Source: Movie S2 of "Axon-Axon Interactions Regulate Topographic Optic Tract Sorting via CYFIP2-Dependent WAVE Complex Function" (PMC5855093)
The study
The authors ask how axons of retinal ganglion cells from the dorsal and ventral retina become arranged in the optic tract, using zebrafish and Xenopus laevis embryos, and what the protein CYFIP2 does in this.

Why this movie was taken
It gives examples from the culture assay, with no CYFIP2 knockdown described. Dorsal and ventral retinal explants from stage 33/34 Xenopus embryos were grown together on poly-L-lysine and laminin. The explants expressed membrane RFP or GFP so that each axon's origin could be told, but the movie itself is phase-contrast (grey, no fluorescence), to limit phototoxicity. Four panels show separate encounters between a growth cone and another axon. Homotypic (same origin): A, ventral with ventral; B, dorsal with dorsal. Heterotypic (different origin): C and D, dorsal with ventral. Printed labels mark each axon's origin. Images were taken every 30 s, from before contact until the behaviour ended or 45 min had passed. No clock or scale bar is given; how the file's frames map onto real time is unsure.

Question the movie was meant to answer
What does a growth cone do when it meets another retinal axon, and does this depend on where in the retina the two axons come from?

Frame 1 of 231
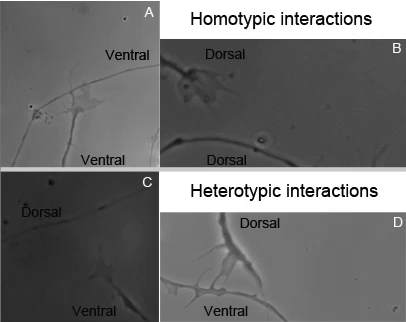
Each panel stages one meeting between a retinal ganglion cell growth cone, the motile tip of an axon, and the shaft of another retinal axon. Growth cones explore by polymerising actin: bundled filaments push out filopodia and branched networks spread thin lamellipodia, while adhesion to laminin gives traction and microtubules follow to consolidate the new shaft. In other work, CYFIP2 belongs to the WAVE complex that drives Arp2/3-branched actin, and it also partners with FMRP in controlling translation, so it could link contact to changes in protrusion. On a uniform laminin substrate, without the tract's own cues, the assay asks whether contact makes a growth cone track along, cross or withdraw from an axon, and whether shared retinal origin matters.

The encounters begin at different stages. In A, the ventral growth cone has spread against the other ventral axon, with a filopodium extending beyond it. In B, the dorsal growth cone is broad and fringed with filopodia but still short of its dorsal partner; in C, the smaller ventral growth cone also has a gap to cross. In D, processes from the dorsal axon appear to touch the ventral shaft, which bears side protrusions of its own. One frame cannot yet reveal any response.

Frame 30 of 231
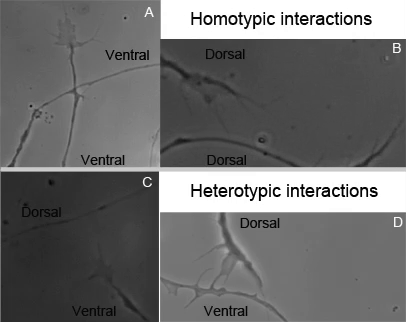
The ventral growth cone in A crosses the other ventral axon and keeps growing. Its filopodium already reaches over, the lamellipodium follows, and a shaft then consolidates behind it as the growth cone spreads again on the far side. This fits actin-driven protrusion finding grip on laminin beyond the axon, with microtubules probably filling the new shaft. Part of the lamellipodium stays on the near side, shrinks to a spiky remnant with a thin bridge to the partner, and is mostly resorbed. The growth cone shows no collapse and does not turn to track along its partner.

Meanwhile a motile swelling, fringed with small lamellipodia and filopodia, advances along the contacted axon toward the crossing, leaving a thicker axon behind it. It is probably another growth cone using that axon as its path, though growth-cone-like actin waves, known from other neurons (PMC5741660), could look similar. Its origin is not labelled.

In B, which starts moving only as A stops, the dorsal growth cone spreads, then narrows and elongates. Long filopodia extend ahead and toward the other dorsal axon, without clear firm contact. A further process has grown in nearby.

C and D do not change at all, so they are probably held frames, not inactive growth cones.

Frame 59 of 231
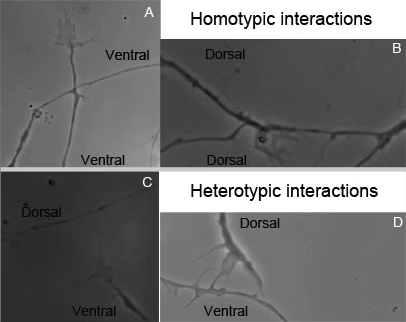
The dorsal growth cone in B grips the other dorsal axon, pulls on it, and starts to work around it. A filopodium touches first and draws the partner's shaft into a peak, so contact is adhesive and actomyosin-driven retrograde flow is probably transmitting force through it. The growth cone then spreads a broad lamellipodium on the near side while its own shaft comes to lie against the partner's for a short stretch. In other cultured axons, such shaft-to-shaft zippering reflects adhesion competing with tension (PMC5478281). The near-side lamellipodium later breaks up into thin processes and withdraws as fresh lamellipodium spreads on the far side. By now the growth cone could cross or track along its partner; neither outcome is settled, and it shows no collapse.

The contacted axon changes course too. Its sagging segment meets the neighbouring process and rises within a few frames into a taut, straight line between that process and the contact; fine threads still trail from it. Detachment from laminin under tension probably explains this, but the neighbour may supply part of the pull.

A, C and D remain unchanged, still consistent with held frames, so C and D cannot yet show a heterotypic response.

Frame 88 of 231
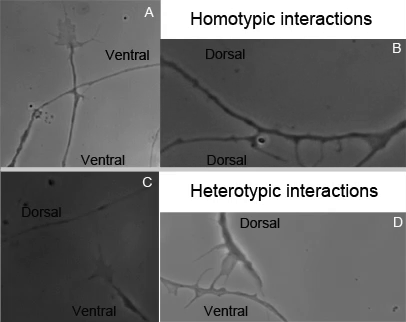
The dorsal growth cone in B divides its effort: one branch crosses the other dorsal axon, while another front tracks along it, and tracking wins. The far-side lamellipodium first streams away from the shaft as a broad branch that leaves the view and becomes dense, as if a crossing axon were forming. It then thins to a narrow thread, so that attempt is largely abandoned, perhaps as actin and shaft contents are withdrawn into the competing front.

Meanwhile a thickening advances stepwise along the taut shaft toward the neighbouring process. It pauses where an older thread ties the shaft down, then sends a fresh lamellipodium over the remaining stretch, and a membrane web fills the junction ahead. This is fasciculation; adhesion between the axons probably gives the actin clutch a second surface to pull on besides laminin, though phase contrast cannot identify the molecules. Of the processes now hanging from the shaft, one is the thinned branch and one is the older thread.

The partner's peak also relaxes: its free limb drops back almost straight and joins the shared stretch further along by a short link, so the two shafts have slipped or partly unzipped there as tension changed.

A, C and D remain unchanged, so heterotypic responses are still unseen.

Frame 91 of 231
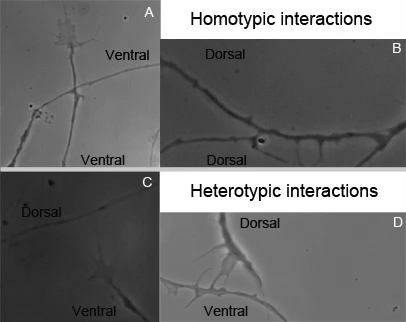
The dorsal growth cone in B is finishing its passage along this segment, and the joined axons are consolidating behind it. The membrane web in the junction with the neighbouring process shrinks to a narrow, darker join, so its spread lamellipodium has either withdrawn or moved onto the next stretch of axon. No distinct growth cone is visible beyond the junction, so I cannot tell which.

The shortest side process behind it disappears early in the interval, while two longer ones still reach the laminin and one of them thickens. This suggests that weakly anchored protrusions are resorbed as branched actin is dismantled, while those held by adhesions persist under tension. The shaft stays taut and thick, and the axons do not separate, which strengthens the reading of fasciculation. A small new protrusion near the first contact shows that the shaft membrane is still active.

A, C and D do not change, so heterotypic contact remains untested.

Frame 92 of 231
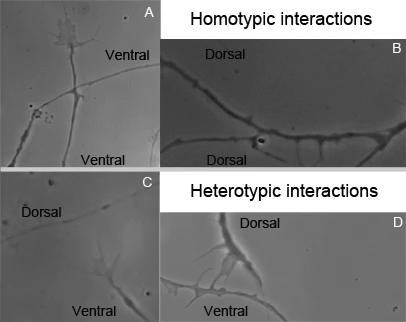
The ventral growth cone in C is now exploring the space in front of the dorsal axon, so a heterotypic encounter is finally under way. Its body stays about where it was, but its outline changes: the compact, spread tip becomes more finely branched. A new filopodium angles out on one side, the blunt side protrusion gives way to a thin, faint process, and a long filopodium points at the dorsal shaft. Bundled actin is probably extending at some sites while the lamellipodial network withdraws at others, which is ordinary sampling before contact.

The long filopodium does not clearly reach the dorsal axon, and that shaft is not bent or pulled, so I see neither adhesion nor a contact response. The panel also brightens, so part of the filopodium's apparent length may only be better visibility.

The other panels do not change. B has now stopped as C starts, supporting the view that the panels play in turn and stillness is a held frame.

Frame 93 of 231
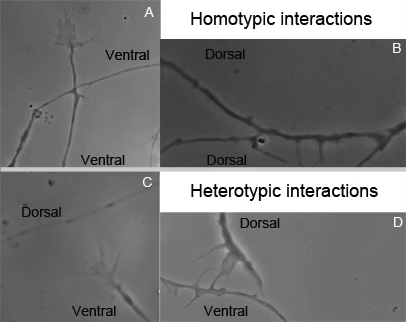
The ventral growth cone in C shifts from mainly filopodial probing to spreading, still without touching the dorsal axon. A thin lamellipodium widens on one flank, around the bases of the long forward filopodium and the fine side process, while the other filopodium keeps its position. Branched actin, the kind Arp2/3 makes, is probably filling the space between bundled filaments. The growth cone's base does not advance, and the long filopodium still ends short of the shaft, so this remains exploration before contact. Clearer contrast may exaggerate how much the veil has spread.

In the dorsal axon, two swellings move a short way along the shaft in the same direction, while the shaft keeps its course and nearby debris stays put. They are probably cargo or membrane carried along the axon, though slight sliding of the shaft is possible. Without contact, I do not read this as a response to the growth cone.

A, B and D do not change.

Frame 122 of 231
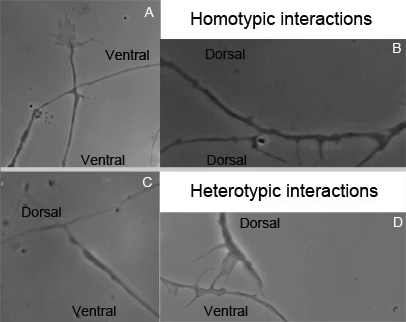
The ventral growth cone in C makes the first clear heterotypic contact, pulls on the dorsal axon, then loses its spread form. It advances as its lamellipodium splits into branches, and fine processes reach the dorsal shaft at two places. The shaft is then drawn into kinks toward the growth cone, so the contacts bear load, probably through adhesion coupled to actomyosin.

The side process disappears and its kink relaxes, while the remaining branches merge into one tapered process. The dorsal shaft soon springs nearly straight, keeping a small peak where the ventral tip still holds. That contact has shifted back toward the ventral axon's base, which suggests contraction while attached.

Losing lamellipodium and side branches together looks like collapse, unlike A and B, and probably reflects reduced branched actin with raised contractility. However, the ventral shaft has not withdrawn, and faint strands beyond the contact leave crossing possible. A, B and D remain held.

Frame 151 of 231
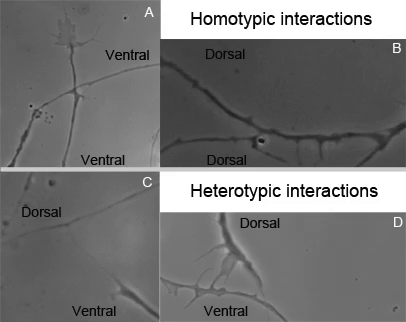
The ventral growth cone in C collapses and retracts from the dorsal axon, which settles what the last note left open: it does not cross. Its thick front pulls away quickly at first, back along its own path, then more slowly, and a swelling moves back with it. Actomyosin contraction, with loss of grip on laminin, probably drives this, and the swelling may be shaft contents gathered up by shortening.

The contact itself outlasts the withdrawal. A very thin tether, probably a retraction fibre, still runs from the tapered tip to a small nub on the dorsal shaft, so adhesion there did not simply fail. The shaft stays almost straight, so the tether carries little load.

By the end, short side protrusions reappear at the retracted tip, suggesting actin assembly is resuming and collapse is local and reversible.

This differs from A and B, but it is one heterotypic example. A, B and D remain held.

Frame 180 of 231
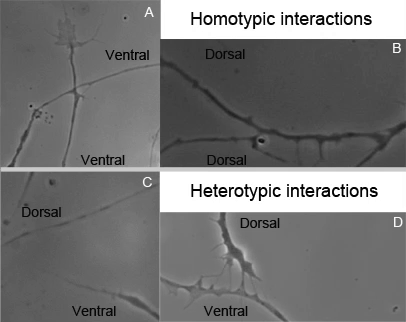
The dorsal growth cone in D condenses while attached to the ventral axon, yet keeps probing past it, so its response is not a simple collapse. Its broad web thins to narrow strands, the leading end plants a foot on the ventral shaft, and several straight processes briefly fan onto it. The body then becomes dense and spiky, the strands thin, and the front shortens. The ventral shaft is tented where a strand attaches, confirming the contact suspected at the start and showing that it bears load. Lost branched actin and increased actomyosin contraction probably explain the condensation. Meanwhile a filopodium on the dorsal axon's own side stretches out beside the ventral shaft, then shortens again, and a fine thread emerges briefly beyond the ventral shaft. The growth cone has neither crossed nor withdrawn.

Before C stops, the ventral tip regrows. A new process sprouts at the tip and lengthens on a heading away from its old contact while the tether is still there; the tether then fades from the dorsal side and the nub on the dorsal shaft flattens. Because both are visible together, the new process is not the old tether collapsing. Regrowth therefore begins before the contact is fully released.

A and B remain held.

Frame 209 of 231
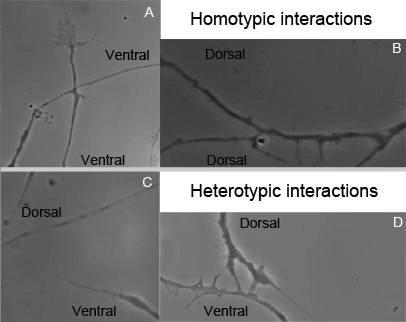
The dorsal growth cone in D recovers and turns instead of retracting. Its dense front lengthens again beside the ventral shaft, held to it by a foot. A long, straight filopodium then re-extends past the contact, on the dorsal axon's own side as before, but this time it persists, running roughly parallel to the shaft. Late in the interval the front swells into a small, spiky growth cone behind that filopodium, held clear of the shaft except for the short foot. Actin assembly is therefore probably favoured on the side away from the contact, with traction coming from laminin. This is neither crossing nor, yet, fasciculation.

Behind it, the side strands are remodelled into a stout, forked branch still attached to the ventral shaft, which stays slightly tented where strands pull on it. Adhesion therefore persists while the tip steers off, and tension on these strands could still pull it back.

A, B and C are held.

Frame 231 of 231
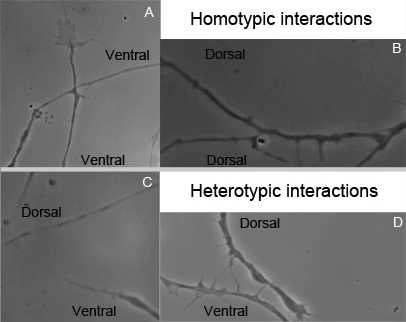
The dorsal growth cone in D completes its turn and grows past the ventral axon without crossing or fasciculating. Its front quickly extends along the filopodium's heading, the shaft thickens behind it, and a short, spiky growth cone keeps spreading and reshaping beside the ventral shaft, with a gap between the shafts. Part of the tip leaves the view, so how far it goes cannot be judged. Actin and traction on laminin probably led, with microtubules and shaft contents following; the swellings left on the new shaft may be such material moving in.

The contacts behind it are mostly dismantled. The stout forked branch shrinks to a stub with a fine thread, and the forward foot thins to a slender bridge that still raises a small peak on the ventral shaft. Another thin thread spans the gap farther forward for a time and is then lost, so the two axons can still touch and adhere. Adhesion did not hold the tip back, so the pull I thought possible did not prevail.

Both heterotypic tips avoided their partner, by retraction in C and turning in D, whereas homotypic tips crossed or tracked. Four examples suggest origin matters but cannot give frequencies or show CYFIP2's role.

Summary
Retinal growth cones explore laminin with actin-based filopodia and lamellipodia, grip whatever axon they touch, and then continue or steer away. The panels play strictly in turn (A, frames 1–25; B, 25–91; C, 92–166; D, 167–231). If each frame is one 30 s image, as the clock in the paper's knockdown movie runs, they last about 12, 33, 37 and 32 min. In A, a ventral growth cone crosses a ventral axon and spreads again beyond it, while another motile swelling advances along the contacted axon. In B, a dorsal growth cone touches a dorsal axon, draws its shaft into a peak, sends a temporary branch across, then tracks along it, and the joined stretch thickens. In C, a ventral growth cone probes, contacts and kinks a dorsal axon by 122, then has collapsed and retracted by 151, trailing a thin tether; a new process sprouts before the tether is released (about 157–166). In D, a dorsal growth cone tents a ventral shaft, condenses, then turns and grows past by 231 while most of its attachments shrink. Actin assembly, contractility and adhesion probably drive these changes, but phase contrast shows none of them directly.

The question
Partly. After homotypic contact, growth cones continued: one crossed (A) and one tracked along its partner after a brief crossing branch was abandoned (B). After heterotypic contact, both steered away: one collapsed and retracted (C) and one turned (D). Neither crossed nor fasciculated, though fine strands reached beyond the partner for a time in both. This suggests that shared origin permits continued growth, while different origin favours avoidance, whichever axon approaches. However, these are four chosen examples, so they give no frequencies. Contact angle also differed and might affect the outcome; D's axon already approached obliquely. Origins rest on the printed labels, and nothing here tests CYFIP2.

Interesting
1. Adhesion and pulling occur in both classes: shafts are peaked in B, kinked in C and tented in D. Avoidance may therefore follow adhesion, not lack of it. I am confident of the deformation, less of its cause; adhesion competing with tension, as in axon zippering (PMC5478281), could shape the peak in B. Blocking myosin II or candidate adhesion molecules, with traction force imaging, would test this.

2. In C, a tether outlasts retraction, and a new process on a different heading lengthens while that tether is still attached (about frames 157–159). Collapse therefore looks local and reversible, and regrowth need not wait for contact release. I am fairly sure of the overlap, because both are visible at once. Imaging labelled actin and membrane would show whether release and regrowth are controlled separately.

3. In D, a filopodium beside the ventral shaft, on the dorsal axon's own side, appears early (about 169–176), shortens, then extends again and persists (from about 187) before the shaft follows that heading (after 211). It may set the new direction, but one example shows only order. Laser removal of that filopodium, with labelled microtubules, would test this.

